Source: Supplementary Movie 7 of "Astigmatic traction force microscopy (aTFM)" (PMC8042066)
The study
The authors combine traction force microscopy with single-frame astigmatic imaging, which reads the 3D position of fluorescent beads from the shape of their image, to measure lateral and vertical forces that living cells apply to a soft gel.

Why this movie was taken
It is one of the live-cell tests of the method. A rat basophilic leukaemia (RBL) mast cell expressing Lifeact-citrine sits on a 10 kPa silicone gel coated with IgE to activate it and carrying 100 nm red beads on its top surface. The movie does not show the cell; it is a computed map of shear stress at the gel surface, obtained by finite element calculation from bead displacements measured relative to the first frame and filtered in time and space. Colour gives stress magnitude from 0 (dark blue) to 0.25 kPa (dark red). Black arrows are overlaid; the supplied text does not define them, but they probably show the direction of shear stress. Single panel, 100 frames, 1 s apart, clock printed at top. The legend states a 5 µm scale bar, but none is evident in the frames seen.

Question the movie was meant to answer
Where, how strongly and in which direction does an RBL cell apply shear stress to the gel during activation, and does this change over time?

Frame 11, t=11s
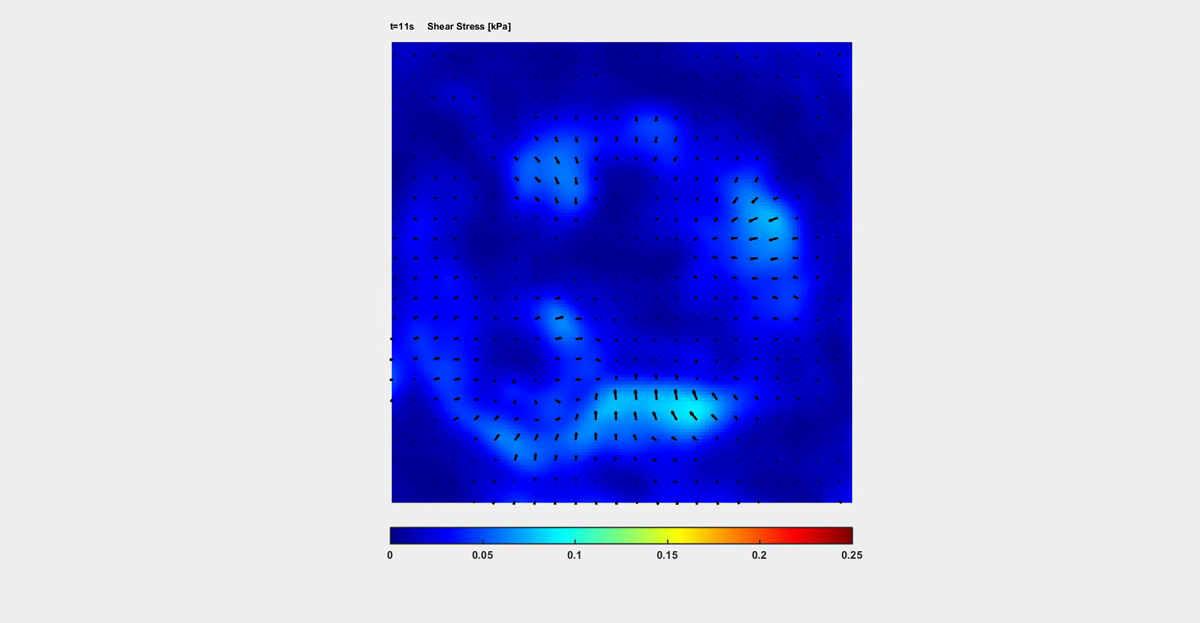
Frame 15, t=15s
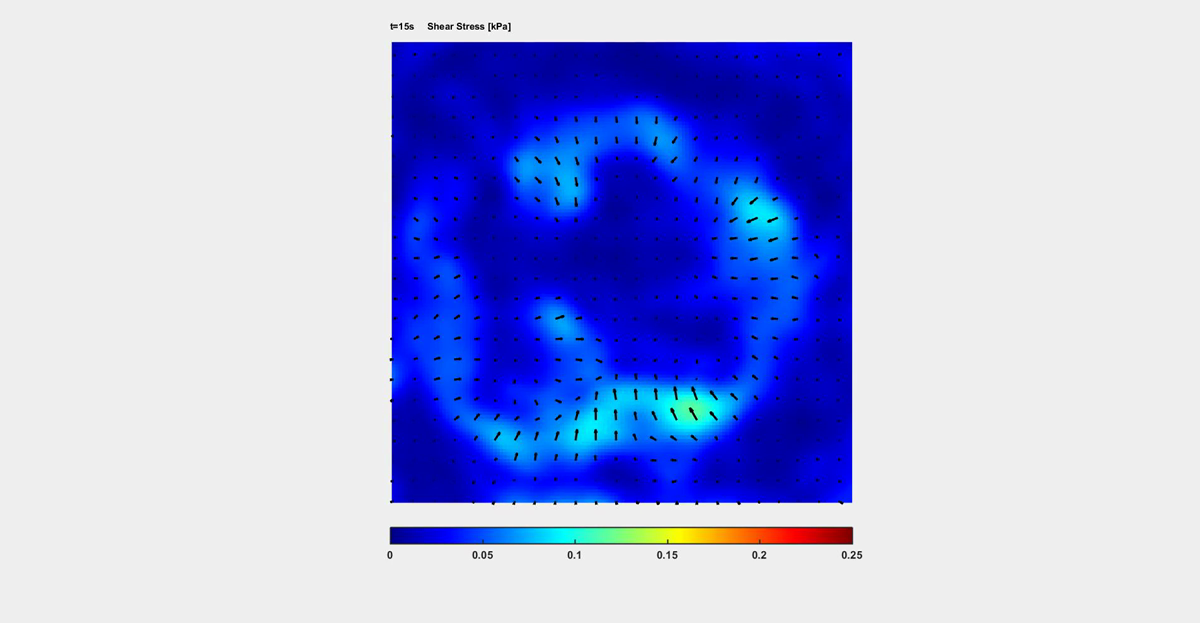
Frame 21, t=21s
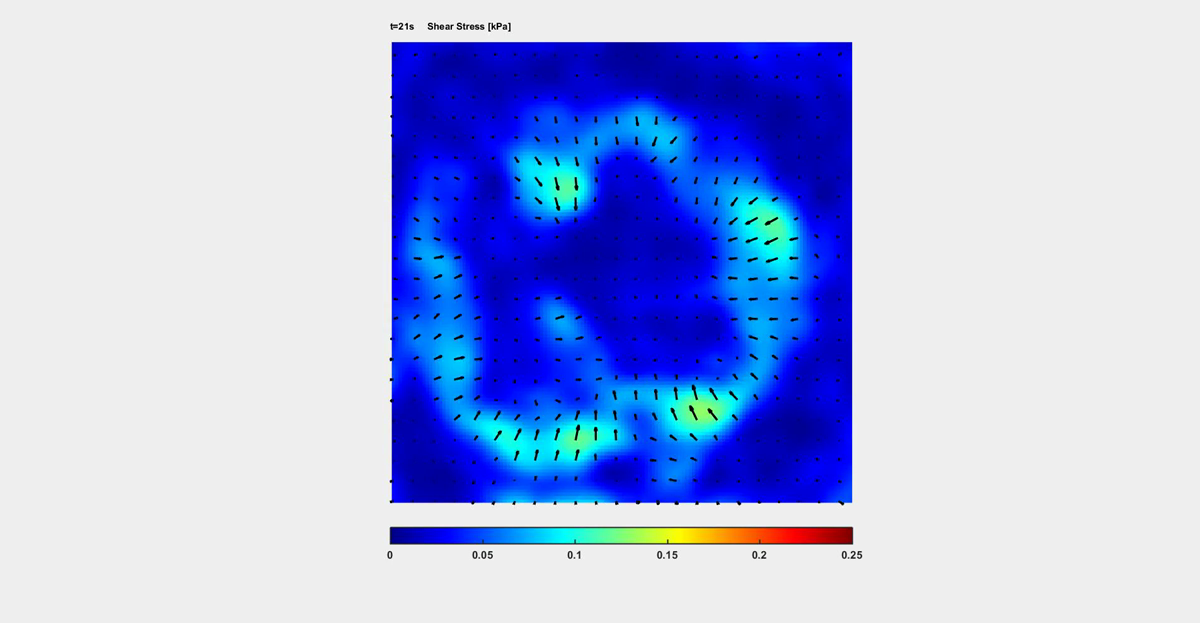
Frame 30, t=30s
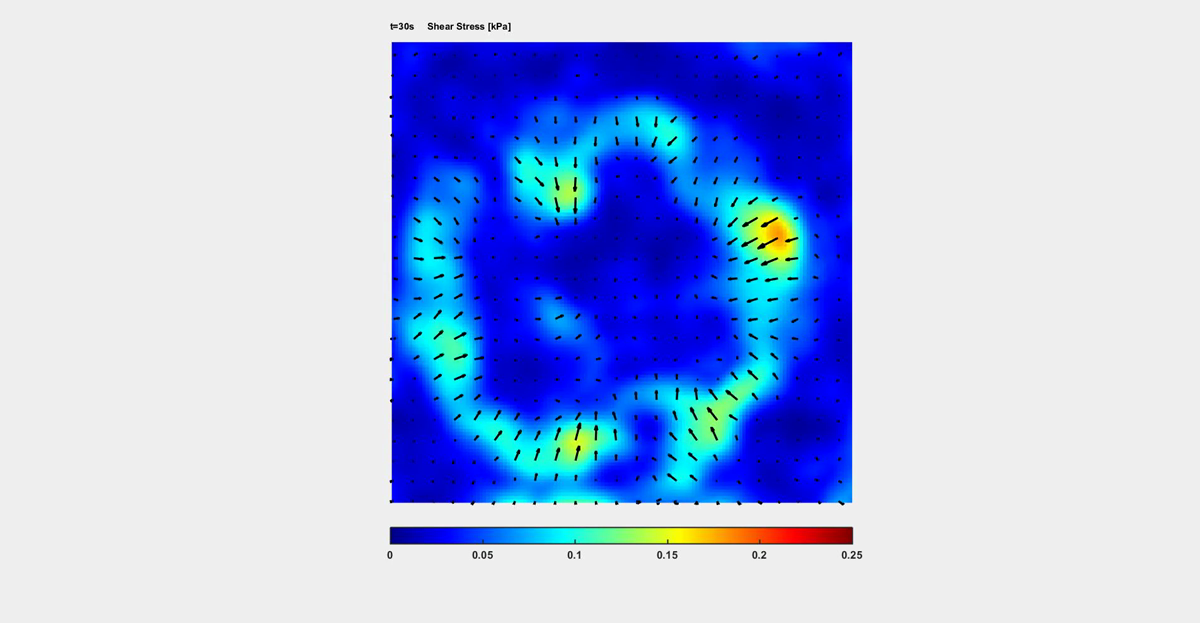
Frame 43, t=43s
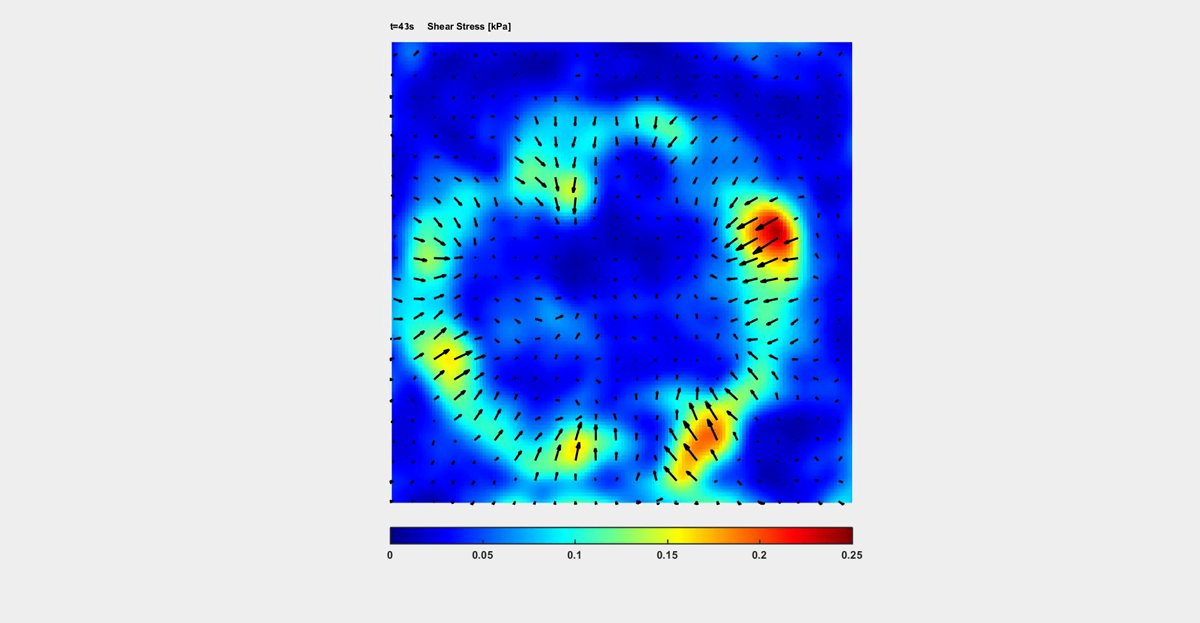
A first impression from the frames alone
A continuous loaded band splits, shifts outward and refills: possibly one local load, failure and renewal cycle. Frames 11-17 show a near-continuous inward-pulling band along the lower rim. By 21-30 its middle weakens and a low-shear gap opens. The two flanking peaks end up farther out than the original band, most clearly on the lower right, with only a weak inner bridge left. From about 53-60 the gap refills with inward shear. The outward shift looks more like replacement of an inner row of contacts by an outer row than smooth drift of one site. Inference: clutch contacts behind an advancing edge slip, then new outer contacts engage about 30-40 s later. Load-and-fail cycles are known at T cell lamellipodia, but a spatially stepped cycle in an activated mast cell is not covered by the background. Filtering and local bead loss are the main alternatives.

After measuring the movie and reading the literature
Mast cell's pull thins, then steps outward
In one spreading mast cell, one stretch of the inward-pulling rim weakens for about 30 seconds and then refills farther out, but the gel there does not visibly spring back, so broken grips are not shown and a stretch lagging behind its neighbours, near the limit of the method, is a simpler account.

The test that would decide this, following single beads in the gap without filtering, cannot be run because bead tracks are not published. Everything below is one event in one cell.

An activated mast cell pulls inward on the gel all round its rim. Along the lower rim the pull is first one band, then a weak gap separates two stronger sites, and from 53 s the gap fills abruptly. This is in the pixels: mean shear in the gap falls from 0.063 kPa at 17 s to 0.043 at 30 s and rises to 0.121 at 66 s. The outward move is a step in two of six columns and a drift in others.

The proposed cause, contacts slipping and then re-engaging, is not supported. The displacement movie is the shear map transposed, so the gel can be read at the gap. It stayed at about 54 nm from 17 to 21 s, then crept inward to 63 nm at 34 s and 68 nm at 53 s, while both flanks gained 20-25 nm. The largest retreat was under 5 nm, below the stated 9 nm uncertainty. A simple traction calculation on this field gives a dip and refill, though shallower than in the movie. The inference is that neighbours pull the gel in while the gap adds little of its own.

Some measurements go the other way. The gel at the gap dips 1.5 nm as shear starts to fall, and the inner row slips back about 4 nm. The left site loses up to 18 nm when the gap refills. A slow partial loss of force could hide below resolution.

The refill deserves caution too. It comes within about two frames, as two adjoining sharp-edged patches of opposite sign. Beads are on average 1.8 µm apart, median filtered and interpolated, although each patch should hold about five beads. Dips of similar depth occur elsewhere. The actin image does not jump and normal stress shows no matching step.

One lead remains: the actin edge here stalls from about 25 to 56 s and moves on at 57-59 s, just after the displacement step. The timing shifts with the threshold, and the edge comes from a heat-map residual, so it is weak.

The paper says the cell constantly formed fresh contacts, and Fig. 3g shows the gap at 40 s without comment. Undulating RBL edges and locally timed force in spreading fibroblasts are known; sparse beads make detailed traction unreliable. Uneven spreading is the simplest account.

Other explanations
1. Local load, failure and renewal (first reader): about 12%. For: shear falls and reloads farther out; the small inner-row retreat; the left site's 18 nm retreat at f52-56. Against: no resolvable recoil in the gap when it opens, slow onset, edge not retracting then (row 142.1 to 143.3 at col 84 over t17-25). The reader's refuting condition (gap beads moving monotonically inward) is met within 2-5 nm in the interpolated field only; raw beads untested.

2. Sampling or bead-linking artefact as the main cause, including the f53-55 refill: about 15%, and likely a contributor. For: 0.3 beads per µm2 (about 1.8 µm spacing), a 10-point median filter that passes steps, cubic interpolation; two adjacent sharp-edged patches of opposite sign, +17.9 and -18.1 nm; dips of like depth elsewhere. Against: the patches are 17.5 and 15.5 µm2, about 5 beads' worth each on average, so a one-bead cause is not shown; the displacement stays stepped; patches at the top and right rise in the same seconds.

3. Stage drift or registration jump: under 5%. Actin does not jump; rigid translation plus uniform change explains 36% of the rim's f52-56 variance and cannot give opposite signs in adjacent patches.

4. Artefact of the shear display alone: under 5%, as the event is in the displacement movie.

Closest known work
Nearest: PMC6405992 (RBL actin patterns, opened by search words): RBL cells spread in the first 60 s (35 of 42 reach full extension), then 35 of 35 spreading cells show lamellipodial undulations. Same uneven edge behaviour, no force maps. Left as new: only a local traction gap and refill in one such cell.
PMC8042066 (source, opened): same cell; fresh contacts while spreading are stated, this gap is not.
PMC8041833 (2D TIRF-SIM-TFM, opened by search words): displacement and stress under activating RBL cells; no local split or refill in the passages read.
PMC2581916 (fibroblasts spreading on pillars, opened by search words): continuous protrusion with low force, then periodic contractions (about 20 s) with high force, and locally mixed motility modules. Same kind, different cell.
PMC10719052 (Bayesian TFM, opened by search words): at 0.4 beads per µm2, close to 0.3 here, ridge and lasso estimates are poor, including for nearly round cells. Bears on the artefact rival; the finite element method used here was not tested there.
PMC2535565 and PMC4167701 (adhesions and lamellipodial cycles): abstracts only, not opened.
T cell lamellipodial load-and-fail: two searches identified no paper on it; not verified.

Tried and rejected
Actin drift at the refill: none. Rigid shift of the displacement field: R2 0.36. Matching step in normal stress: none; field-wide step size at f53-55 is ordinary and the largest is at f83-85. Actin kymograph from the minimum colour channel: contaminated by the heat map, discarded, replaced by a decoded residual that may still carry some leakage. Dip search in HeLa Movie 3 found nothing, but its display runs to 1 kPa, so the null is weak. Not run: unfiltered single-bead tracks, adhesion markers and other RBL cells, none of which is published with the paper.

